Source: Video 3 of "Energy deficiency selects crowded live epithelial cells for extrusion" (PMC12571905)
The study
The authors film monolayers of MDCKII cells (dog kidney epithelial line) and mouse lung slices to ask what picks out particular cells for extrusion, the process in which a cell is squeezed out of the layer. Extruding cells may be alive or apoptotic.

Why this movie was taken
The authors use the phase brightness of the junctions around a cell as a readout of change in cell volume. Here they combine it with a marker of apoptosis, to examine cells extruding by apoptosis. It is a single panel, a close crop, with phase contrast in grey and a fluorescent reporter of cleaved caspase-3 in green (the methods name a live caspase-3/7 dye). No drug or osmotic treatment is given for this movie. The caption says one image every 2 min; the methods give 10 s for some similar filming, so the interval is not certain. No clock or scale bar is seen in the first and last frames.

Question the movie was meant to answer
Does the phase brightness of the junctions around an apoptotic cell change before it extrudes, or not?

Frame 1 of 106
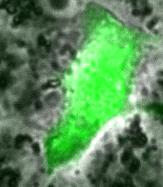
An MDCKII monolayer is a sheet of kidney epithelial cells sealed to each other by tight and adherens junctions and anchored below to their substrate. The sheet stays intact while losing cells because, as other work in MDCK shows, neighbours extend basal lamellipodia and pull on actomyosin cables to squeeze a departing cell out and close beneath it [PMC7810754]. In apoptosis, executioner caspases such as caspase-3 cut cytoskeletal and signalling proteins and drive contraction. Cells also lose ions and water and shrink, and a shrinking cell should change the phase contrast at its borders, through altered height or intercellular space. The movie asks whether that border signal changes before this dying cell extrudes.

The central cell has already activated its caspases: reporter fills its body, while the neighbours show almost none. The one exception is a dark wedge beside its bright corner, with roughly a sixth of the signal. Filming therefore starts after commitment, and any earlier volume change may have been missed. The cell has not extruded; it is still elongated and angular, fitted between its neighbours, with no obvious rounding or blebbing. Its borders are uneven at the outset, strongly phase-bright along one long curved contact and at a nearby corner, but dim or dark elsewhere. This one-sided brightness could reflect local height differences or a widened cleft, so it is a baseline and does not yet show shrinkage.

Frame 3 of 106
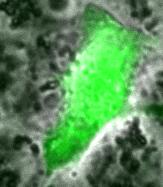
The dying cell is holding its place in the sheet: although its caspases are active, it has not begun any visible contraction or expulsion. It keeps its elongated, angular outline and its contacts with every neighbour, and the reporter signal stays about as strong and as widely spread. The strongly phase-bright curved contact and the bright corner persist, while the dimmer borders have not brightened, so there is no sign yet of a volume change. Caspase activity and mechanical collapse are therefore separable here, at least briefly; probably the junctions and substrate attachments still carry enough tension to keep the cell stretched.

Inside the neighbour across the bright contact, dark granules shift slightly, which fits ordinary movement of organelles or vesicles in a living cell. The neighbours show no coordinated advance toward the dying cell.

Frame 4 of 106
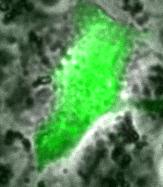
The dying cell is still held in the sheet and has neither contracted nor begun to extrude. It and its neighbours shift together by the same amount, so this is drift of the field or of the whole sheet, not neighbours pushing the cell. Relative to them it keeps its length, width and pointed ends, and its reporter stays about as strong and as widely spread. Caspase activity is therefore still not accompanied by measurable shrinkage.

The curved contact remains phase-bright. Its band looks slightly softer and broader in places, but a small focus change could do that, so I would not read it as a volume change. The other borders have not brightened. In the neighbour across this contact, the dark granules rearrange only slightly within their cluster, consistent with ordinary organelle movement. That neighbour's edge keeps its curve, with no sign that it is moving beneath the dying cell.

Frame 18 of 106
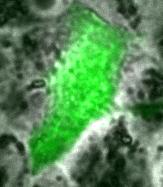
The dying cell still resists collapse: well into caspase activation it has neither contracted, rounded nor blebbed. Once the continuing shared drift is discounted, its length, width and pointed ends are nearly unchanged, so its attachments probably still hold it spread. The caspase reporter gradually loses its uniformly intense centre and looks more mottled. Bleaching, a focus shift or redistribution of the dye could explain this, and it does not show that caspase activity has fallen.

The curved contact and nearby corner remain strongly phase-bright, without a sustained spread around the cell's other borders. Below its lower end, the border between two neighbours looks more distinct, but that is not a change all around the dying cell. The border readout therefore gives no clear evidence of shrinkage yet.

In the neighbour across the curved contact, a bright-centred, dark-rimmed body becomes clearer, fades, then reappears larger. It is probably a vesicle or vacuole moving through focus; real swelling cannot be excluded. That neighbour's edge is not advancing.

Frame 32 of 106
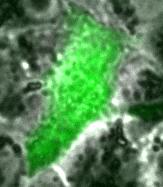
The dying cell remains attached and spread, with no clear contraction, rounding or blebbing. Allowing for continued drift, it keeps its pointed ends and most of its width. Its labelled outline is only 1–2% smaller, too little against a blurred reporter edge to call shrinkage. The mottled reporter shows that active-caspase labelling persists while the cell holds its form.

The main change lies among the neighbours. A curved border running away from the bright corner becomes distinct, bright patches build up beside it, and the border below the dying cell's lower end sharpens into an intense line. A bright spot also appears between the cells beyond the opposite flank. The dying cell's own dim borders do not brighten to match. Widening clefts or local height changes between neighbours could explain this. A simple focus shift is less likely, because granules inside the neighbours stay about as crisp.

That the brightening reaches borders away from the dying cell does not rule out a link to it. In the study's companion phase movie, junctions brighten all round a cell before it extrudes, and borders between its neighbours flash briefly too. What is missing here is the complete ring.

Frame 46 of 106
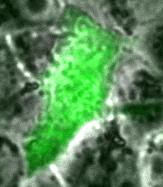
The dying cell is beginning to change, though it does not collapse. Its interior, until now darker than or level with the sheet, grows about a fifth phase-brighter, and its labelled outline shrinks by about 4%, while its pointed ends stay and its length falls only 1–2%. A cell that draws in and thickens would look like this, but the change is still small. Its caspase label persists, slightly weaker, with fine curled lines at the paler upper end that could be membrane folds.

The clearest change is still in the sheet beside it. Two neighbours share a border that lights up as a beaded line running to the dying cell's flank, starting as one bright spot and then extending. A shorter bright stretch also appears near the upper end. The beads are probably small pockets of fluid or folds along the junction, though focus could contribute.

Meanwhile the bright patches beyond the corner merge into a band, which then dims and broadens. Border brightness thus rises and falls between neighbours, while the dying cell's own brightness stays on the curved contact and nearby corner and does not spread round its perimeter.

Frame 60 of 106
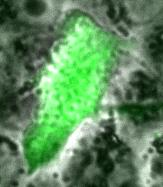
The dying cell is now changing visibly: its whole body turns phase-brighter, by about a third, while the surrounding sheet does not. A row of bright, rounded patches builds up on the flank opposite the curved contact and persists. Its labelled outline shrinks by another 4%, and landmarks in neighbours on opposite sides draw 2–3% closer together, so the sheet appears to follow it inward. Thickening as the cell contracts fits best, with the patches as membrane folds or small bulges. The cell looks brighter and more even because of this phase change; its caspase label, judged apart from it, falls slightly, perhaps by bleaching.

The lit borders between neighbours prove transient: the beaded line and the intense line below the lower end fade almost together, around frames 48–54. Granules in the same neighbours stay about as sharp, so a passing change in clefts or local height is more likely than focus alone.

The curved contact stays strongly phase-bright, though patchier and slightly broader, and brightening still does not encircle the dying cell. A thin dark line now runs from its corner to the faintly labelled wedge.

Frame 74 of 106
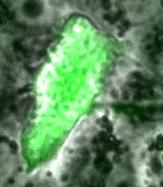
The dying cell is contracting and probably thickening, in what looks like an early step toward extrusion. Its body brightens in phase by about another quarter, reaching the formerly dark lower end, while the sheet around it stays the same. Its labelled outline loses about 4% and its length about 3%. The bright patches on its far flank merge into a thicker, slightly bulging band, probably folded or bulging cortex. In a companion movie, an extruding cell likewise turns from phase-dark to phase-bright and gains a dark outline as its footprint shrinks.

A sharp dark rim now lines its upper end and, later in the interval, the curved contact, where the edge straightens. A steeper, taller cell side under cortical tension would produce this. The lower end looks brighter because of the phase change; its caspase label there is flat or slightly lower, so this is not evidence of more cleaved substrate.

The broad brightness at the curved contact narrows to a thin line, and no bright junctional ring forms. Neighbours on opposite sides move another 1–2% closer together, so they follow the retreating cell without any visible front advancing beneath it.

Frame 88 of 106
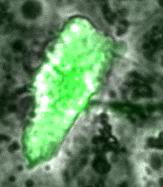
The dying cell goes on contracting at a slow, steady pace. Its lower tip draws inward and its blunt upper end settles slightly, shortening it by about 2%, while its middle narrows by about 6% and its labelled outline loses another 4%. The body keeps turning phase-brighter, most strongly at the lower end, which fits a cell gaining height as its footprint shrinks. It stays elongated and attached, and has not rounded up or left the sheet. Neighbours on opposite sides draw only slightly closer, by about 1%.

The surface roughening has spread: the band on the far flank breaks back into beads, and bright patches grow inside the opposite margin. Appearing on both sides, they fit folding or small bulges of a contracting cortex. A faint, reporter-containing lobe becomes clear beside the retracting upper corner; it could be a shallow bleb or a thin part left behind.

Junctional brightness goes the other way. The thin bright line along the curved contact fades while the dark rim persists and extends around more of the cell, so contraction proceeds without a bright ring.

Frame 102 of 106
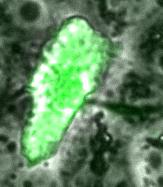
The dying cell's contraction slows: its length falls only about 1% and its labelled outline about 2%, while its body stays phase-bright, at about twice the brightness of the surrounding sheet. Its tips stay pointed. Bright folds persist along both margins and the one facing the bright corner thickens, so cortical tension is probably deforming the surface while attachments hold the cell spread. The rounded lobe at the upper corner persists at about the same size, so it is a stable bulge or thin cell edge and not an expanding bleb.

The dark rim now outlines nearly the whole cell, and no bright ring forms around it even this late. In a companion movie, a cell gains such an outline and a bright body late, as it draws in to extrude, so this cell seems to be at a similar stage but slower or incomplete. Caspase activation is thus followed by contraction here without perimeter-wide junctional brightening, though earlier brightening cannot be excluded.

The neighbour's granule cluster rearranges slowly but stays recognisable, as in living cells.

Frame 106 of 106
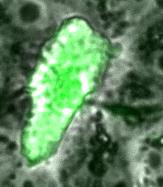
The dying cell ends the movie still in the sheet, but contracted, phase-bright and sharply outlined by a dark rim, as a cell early in extrusion would be. Over this short interval it changes little: its length, width and pointed ends hold, and its beaded folds keep their places along both margins. Its attachments probably still balance whatever tension the cortex generates. Other work in MDCK takes reporter brightening, a bright spot in phase and a sharp fall in cell area as marks that apoptotic extrusion has begun [PMC7810754]. This cell has the first and a bright body, but its area has fallen only gradually.

The reporter-containing lobe at the upper corner remains a small, rounded bulge and neither grows nor retracts. It may be a small stable bleb or a thin cell edge.

The neighbour across the contact reshapes its granule chain and bright-centred vesicle, as living cells do, and no front can be seen moving beneath the dying cell.

No bright ring has formed around the dying cell. After caspase activation, then, this movie shows no perimeter-wide junctional brightening, though it includes neither the time before activation nor the cell's release.

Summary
An epithelium stays sealed while it loses cells because junctions and actomyosin link the departing cell to neighbours that close behind it. In this MDCKII sheet, one cell already has active caspase-3 at frame 1, so death began before filming. Times are uncertain: at 2 min per frame the movie lasts 210 min, at 10 s about 17.5 min.

Through about frame 32 (62 or 5 min) the cell stays spread and its body is phase-dark. Borders among neighbours brighten from about frame 20 and mostly fade by frame 54. From about frame 40 the cell's body turns steadily phase-brighter, ending at more than twice its brightness at frame 18, while the rest of the sheet does not. Folds roughen its margins from about frame 60 (118 or 10 min), and a dark rim outlines most of it by frame 88 (174 or 14.5 min). Its labelled outline shrinks throughout, by about 13–19% between frames 18 and 106 depending on how label dimming is treated: about 9% in length and nearly a fifth in mid-body width. Neighbours on opposite sides end up to 7% closer together, so they follow it inward. This resembles early apoptotic extrusion, when the cell contracts and thickens, but it keeps its elongated shape and is not released before the movie ends. Caspase label declines slowly, perhaps by bleaching.

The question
No bright ring forms around the dying cell before or during its contraction. One curved contact and the nearby corner, about a third of the perimeter, are bright from frame 1, stay so to about frame 67, then fade as the dark rim appears. In the companion phase movie (Supplementary Video 2), by contrast, brightness suddenly encircles a cell well before it contracts. This apoptotic cell thus shows no such perimeter-wide lightening. The movie starts after caspase activation, so it cannot exclude an earlier episode, of which the one-sided brightness could be a remnant. Footprint alone does not measure volume, since the cell probably gains height as it draws in.

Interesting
1. The folds on the far flank become a row of fairly evenly spaced beads (frames 88–106). Surplus membrane may buckle as the cortex contracts around attached sites. Moderate confidence. Image membrane and myosin in three dimensions, then inhibit ROCK, whose cleavage by caspases drives apoptotic contraction in mouse fibroblasts [PMC8087448].

2. Borders among neighbours brighten and fade roughly together (frames 20–54), just as the dying cell begins to brighten and contract. Granules nearby stay about as sharp, and neighbour borders also flash in Supplementary Video 2, so a passing change in height or cleft width is more likely than focus drift. Low to moderate confidence. Repeat with locked focus, z-stacks and a dye in the extracellular fluid.

3. A dark, faintly reporter-positive wedge points at the dying cell's corner from frame 1, and a thin dark line links them from about frame 60. It could be a buried process of this cell, a weakly caspase-positive neighbour, or a recess catching stray fluorescence. Low confidence. Label the membranes of scattered cells and section the sheet optically.

